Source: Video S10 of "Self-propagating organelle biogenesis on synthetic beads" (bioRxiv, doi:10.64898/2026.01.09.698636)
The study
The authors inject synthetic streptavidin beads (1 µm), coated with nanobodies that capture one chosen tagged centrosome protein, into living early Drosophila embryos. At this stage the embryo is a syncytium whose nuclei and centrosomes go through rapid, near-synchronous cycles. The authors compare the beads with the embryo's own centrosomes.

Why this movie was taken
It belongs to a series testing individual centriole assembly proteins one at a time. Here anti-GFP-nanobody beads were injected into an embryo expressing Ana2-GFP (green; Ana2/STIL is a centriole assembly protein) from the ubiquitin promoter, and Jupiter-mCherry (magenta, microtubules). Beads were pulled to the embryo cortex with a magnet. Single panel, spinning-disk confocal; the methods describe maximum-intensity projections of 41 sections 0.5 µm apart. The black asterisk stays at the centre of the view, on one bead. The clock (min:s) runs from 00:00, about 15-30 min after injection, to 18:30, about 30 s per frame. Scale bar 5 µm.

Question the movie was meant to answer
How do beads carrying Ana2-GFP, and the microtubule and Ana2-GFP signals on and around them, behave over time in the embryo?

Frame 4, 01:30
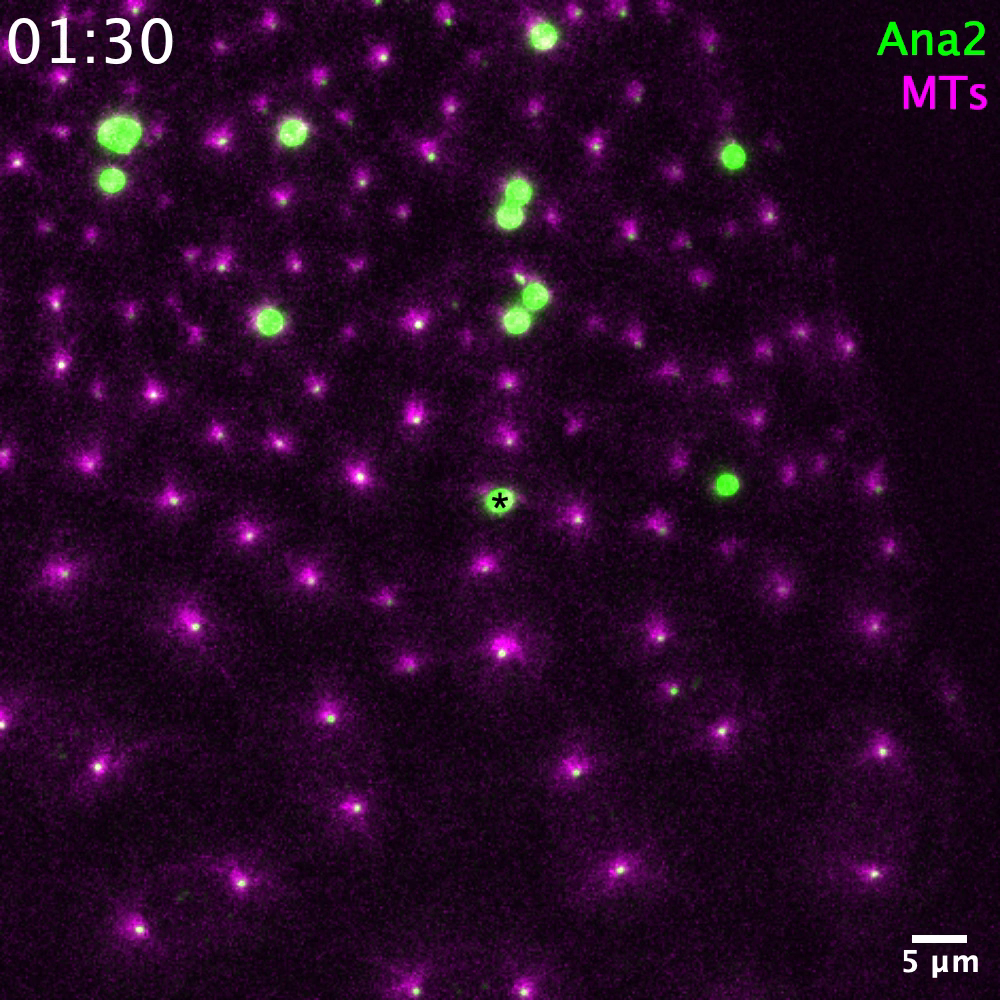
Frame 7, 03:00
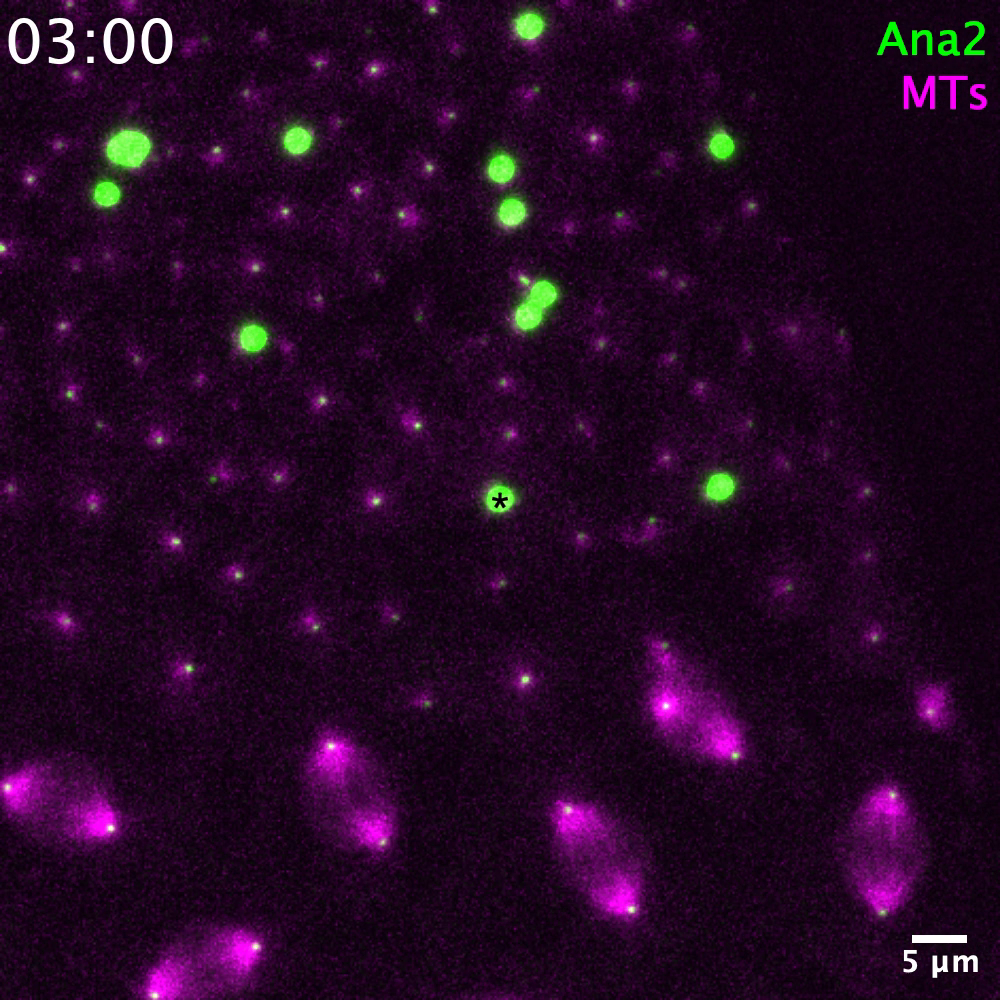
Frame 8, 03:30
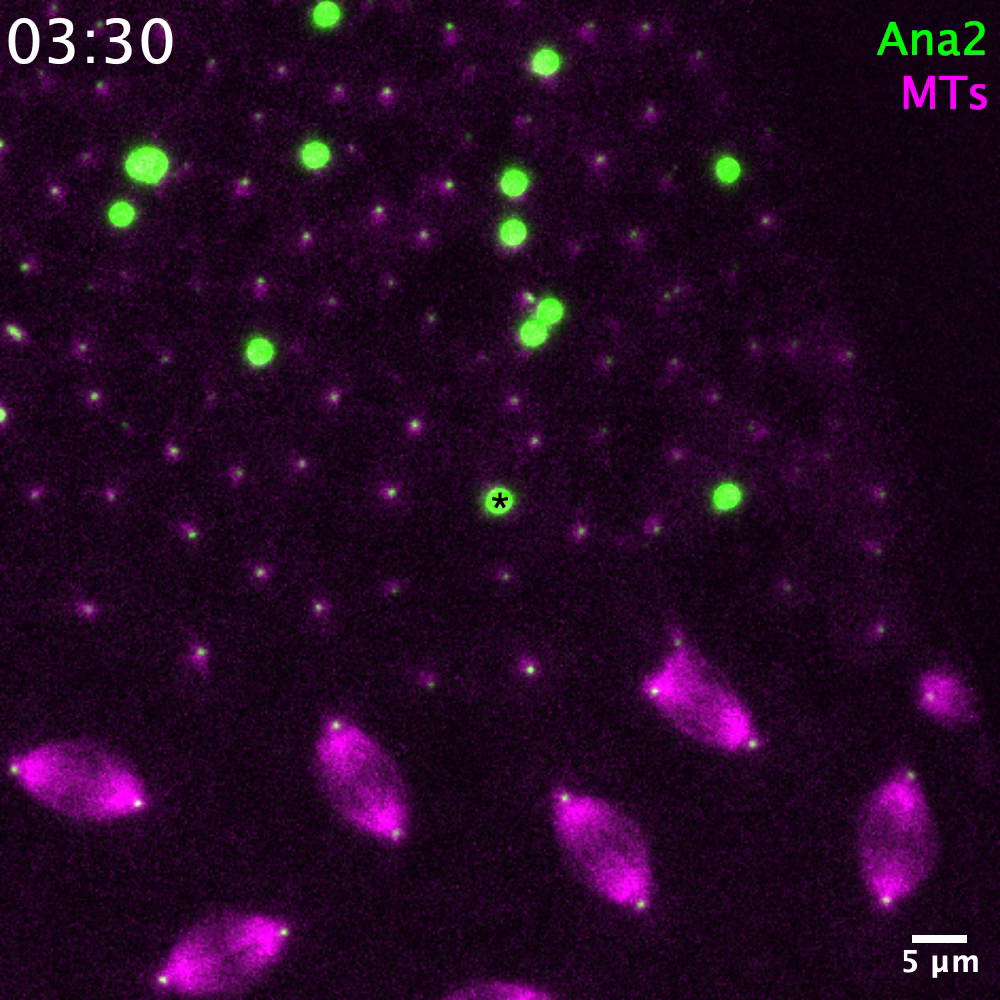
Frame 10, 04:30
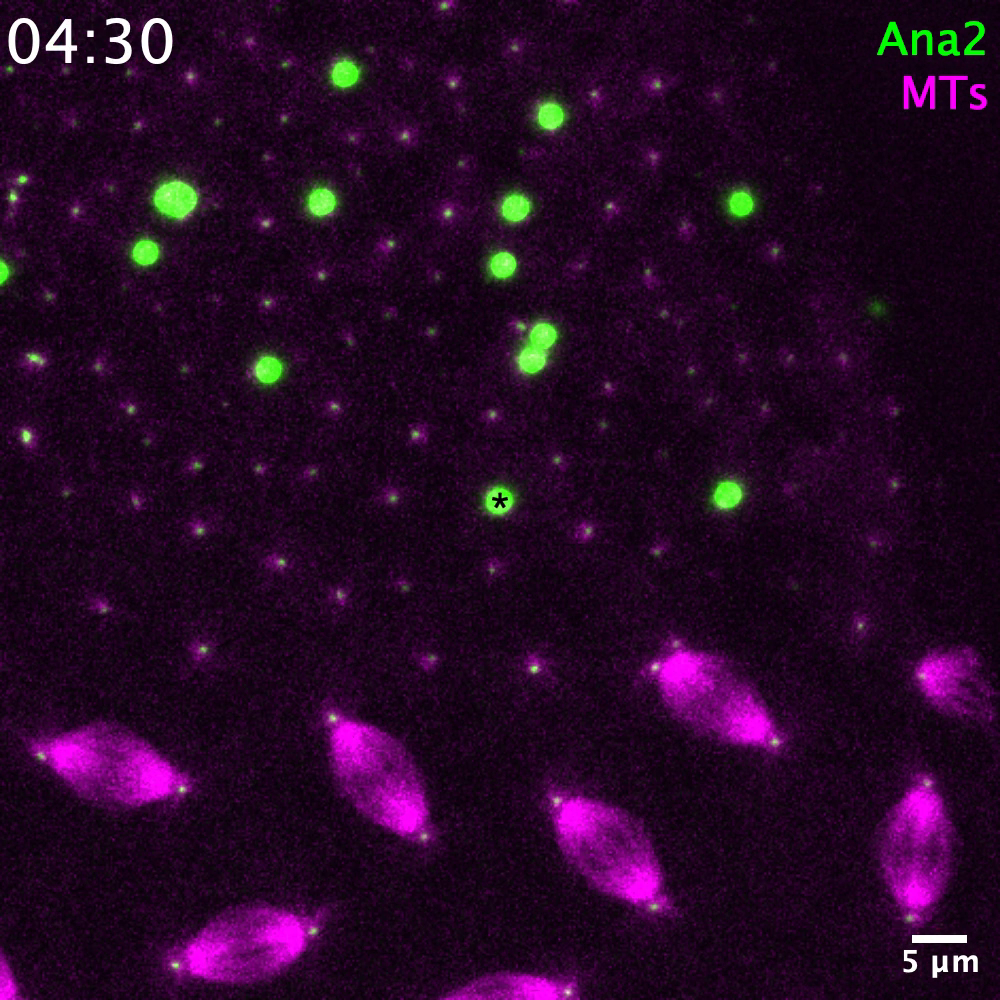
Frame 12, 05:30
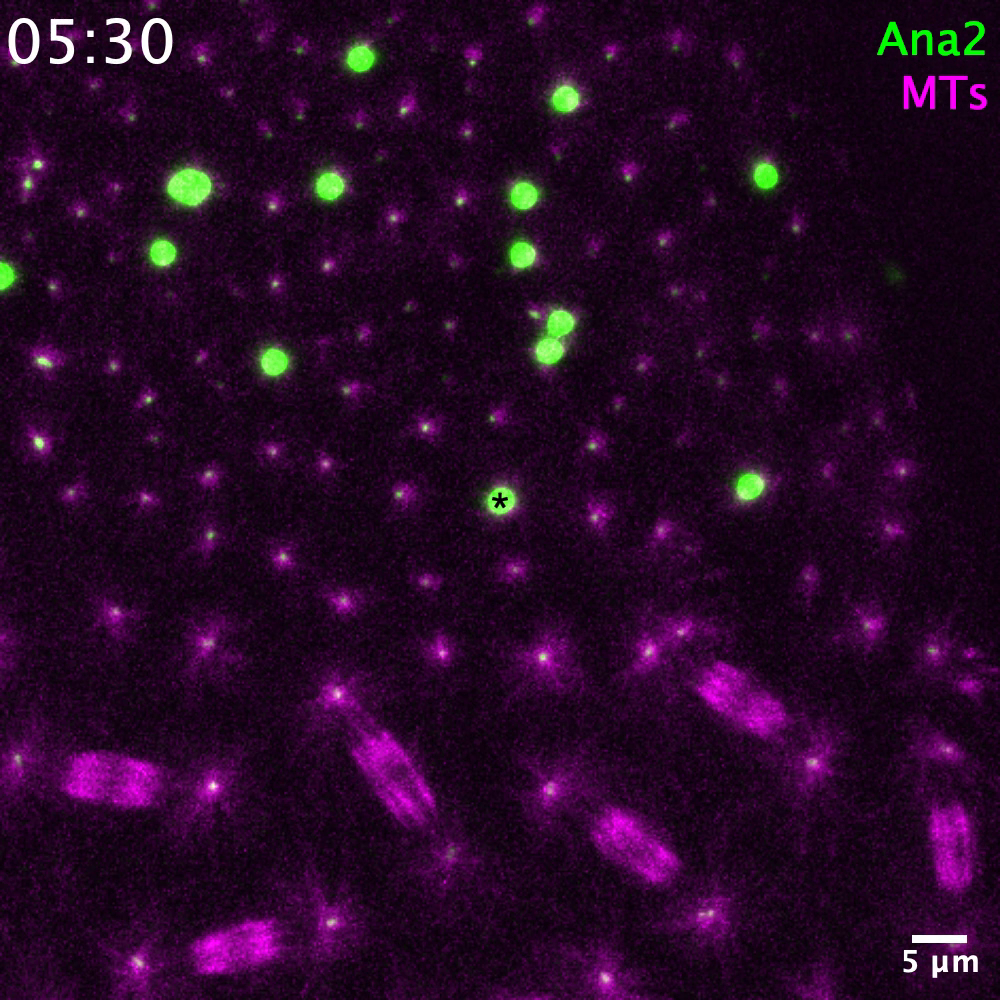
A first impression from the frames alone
Beads and free centrosomes lose microtubules at mitotic entry, exactly when nuclear poles gain them. Seen: between 01:30 and 04:30 the bead halos and nucleus-free asters fall strongly while most Ana2 foci persist and spindle poles brighten. Both recover from 05:30-06:30, and the pattern repeats at 10:30-16:30. Established: centrosomes normally mature in mitosis, while high Cdk1 shortens microtubules. Inference: Ana2 beads and free particles either lack mitotic PCM maturation, lose a contest for tubulin with spindles, or need nearby chromatin/Ran-GTP to keep microtubules. The loss is already visible at 02:00-02:30 and 10:30-11:00, before spindles are built, so spindle competition alone is a weak explanation.

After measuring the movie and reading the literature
Artificial centrosome asters shrink in mitosis, like real ones
Protein-coated beads and the free centrosome-like particles around them lose most of their microtubules each time the embryo enters mitosis and regain them on exit, but the embryo's own centrosomes do the same on the side facing away from the spindle, and the paper already shows this behaviour.

First, what could not be tested: this movie has no Cnn, gamma-tubulin or tubulin signal and no perturbation, so the molecular cause of the loss stays open.

In Video S10 the Ana2 beads and the small particles around them carry microtubule asters between mitoses, lose most of them at mitotic entry and regain them at exit. This is real. All tracked free particles dimmed (11 of 11, then 7 of 7), to about 0.4-0.5 and then 0.2-0.4 of their starting microtubule signal, while Ana2 fell only to about three quarters. Bead halos fell in 8 of 10 beads in the first mitosis and 11 of 12 in the second; three readings did not fall. Steady background, constant bead green and full recovery argue against bleaching, focus loss and bleed-through.

The contrast with nuclear poles does not hold. The side of a pole facing away from the nucleus carries the astral microtubules. It was dimmer at 04:00 than at 01:00 in 8 of 8 poles (ratios 0.20-0.69), and already dimmer at 02:00 in 8 of 8. The pole core also dimmed by 02:00 in 8 of 8. Brightening began at 02:30 on the nucleus-facing side, in 7 of 7 measurable poles by 03:00, when spindle assembly starts. In the second mitosis 6 of 8 poles lost outward signal; the other two are merged tracks from one spindle. So free particles in this embryo do not fail at something nuclear centrosomes achieve; they lack a spindle on one side.

The best reading is one mitotic state that shortens all these asters. A maturation defect special to free particles is less likely, because nuclear poles behave alike. Tubulin competition is unlikely as the main cause: loss precedes spindle growth and recovery begins while spindles are large. Chromatin accounts for the spindle-side gain, not the loss. A role for Cdk1 is inference.

Three of four other movies with microtubule-organising beads (S4, S12, S15) clearly repeat the cycle; S11 does so weakly. Polo beads (S2), with no arrays, show no consistent cycle.

The paper reports it. Figure S8 shows beads and particles with long arrays in interphase and short ones in mitosis, 'like the endogenous centrosomes'. Figure 2E plots Spd-2 on both falling together, and the text and Video S15 legend describe synchronous cycling. Figures 4, S11 and S12 show Ana2 beads without a time course. Of other papers opened, PMC9156973 is nearest: centrosomal Spd-2 and Polo decline before nuclear envelope breakdown. What remains new is the Ana2-only time course and the two-sided pole measurement. Low interest.

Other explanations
1. Free particles or beads lack mitotic PCM maturation. The decisive tests (Cnn, gamma-tubulin per particle) cannot be run on this movie. Against: nuclear poles lose the same astral signal; Fig 2E plots Spd-2 on Sas-6/Ana2 beads and on centrosomes falling together into mitosis. A general fall of Spd-2/Polo before NEB (PMC9156973) may contribute, but is shared. About 6%.
2. Competition with spindles for tubulin. The decisive test (no nuclei) cannot be run. Against: loss starts at 01:30-02:00 before spindle growth, recovery starts at 05:00-05:30 while spindles are still large, and bands at different distances fall almost together. A minor metaphase contribution is not excluded. About 4%.
3. Need for nearby chromatin/Ran. Accounts for the nucleus-facing gain (in S15 beads near chromatin become spindle poles), not for the loss: asters are large in interphase without nuclei, and outward sides are lost beside chromatin. Not tested directly.
4. Optical or display artefact. Against: recovery, stable background, constant bead green. About 1-2%.

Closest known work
Nearest: the source preprint (opened): the same mitotic shortening on Sas-6/Ana2 beads, CLiPs and Spd-2 beads, said to match endogenous centrosomes. Left as new: the Ana2-only time course and the separate measurement of outward and nucleus-facing pole signal, both minor.
PMC9156973 (opened): in fly syncytial embryos centrosomal Spd-2 and Polo peak in S-phase and decline before NEB while Cnn plateaus or rises; no beads, no MT measure in the passages read.
PMC11804907 (opened): Spd-2 beads recruit PCM and MTs in fly embryos; passages read give no cell-cycle time course of MTs.
PMC7755385 (opened): microtubule depolymerisation at mitotic onset and aster regrowth at exit in Xenopus extract, as spatial waves; different system.
PMC9910410 (opened): free MTOCs in parthenogenetic D. ananassae eggs, fixed material; passages read do not address shortening.
PMC10911390 (opened): isolated asters from interphase-arrested gnu embryos, so no mitotic comparison.
PMC7328145 (title/abstract only): Sas-6/Ana2 particles organise PCM and MTs.

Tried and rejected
A check focus detector: threshold too low (150-250 noise peaks per band), focus numbers discarded, bead numbers kept. A check tracker: movement exceeded its radius, 4 usable foci plus clock text; discarded. A check tracker still keeps only 11 and 7 foci, so a track-free band measure was added; its cycle-2 y100-300 'tracks' are clock text and are excluded. A check cycle-2 poles: one spindle merged to zero separation (2 poles, ratios 1.06 and 1.37) and one at the frame edge (no value). My first draft said nuclear poles dimmed on both sides by 02:00: the per-pole count shows outward 8 of 8 but nucleus-facing only 5 of 8, so that is withdrawn. Beads that kept their halo: 2 of 10 and 1 of 12. S11 halo in its first mitosis 38-51 then 68 (no fall below a known interphase level; the movie starts in mitosis), second 60 -> 24-37. S4 late bead-core values and S15 beads acting as poles are contaminated and not used. Recovery wave from the nuclei: at most 1-2 frames, not established.

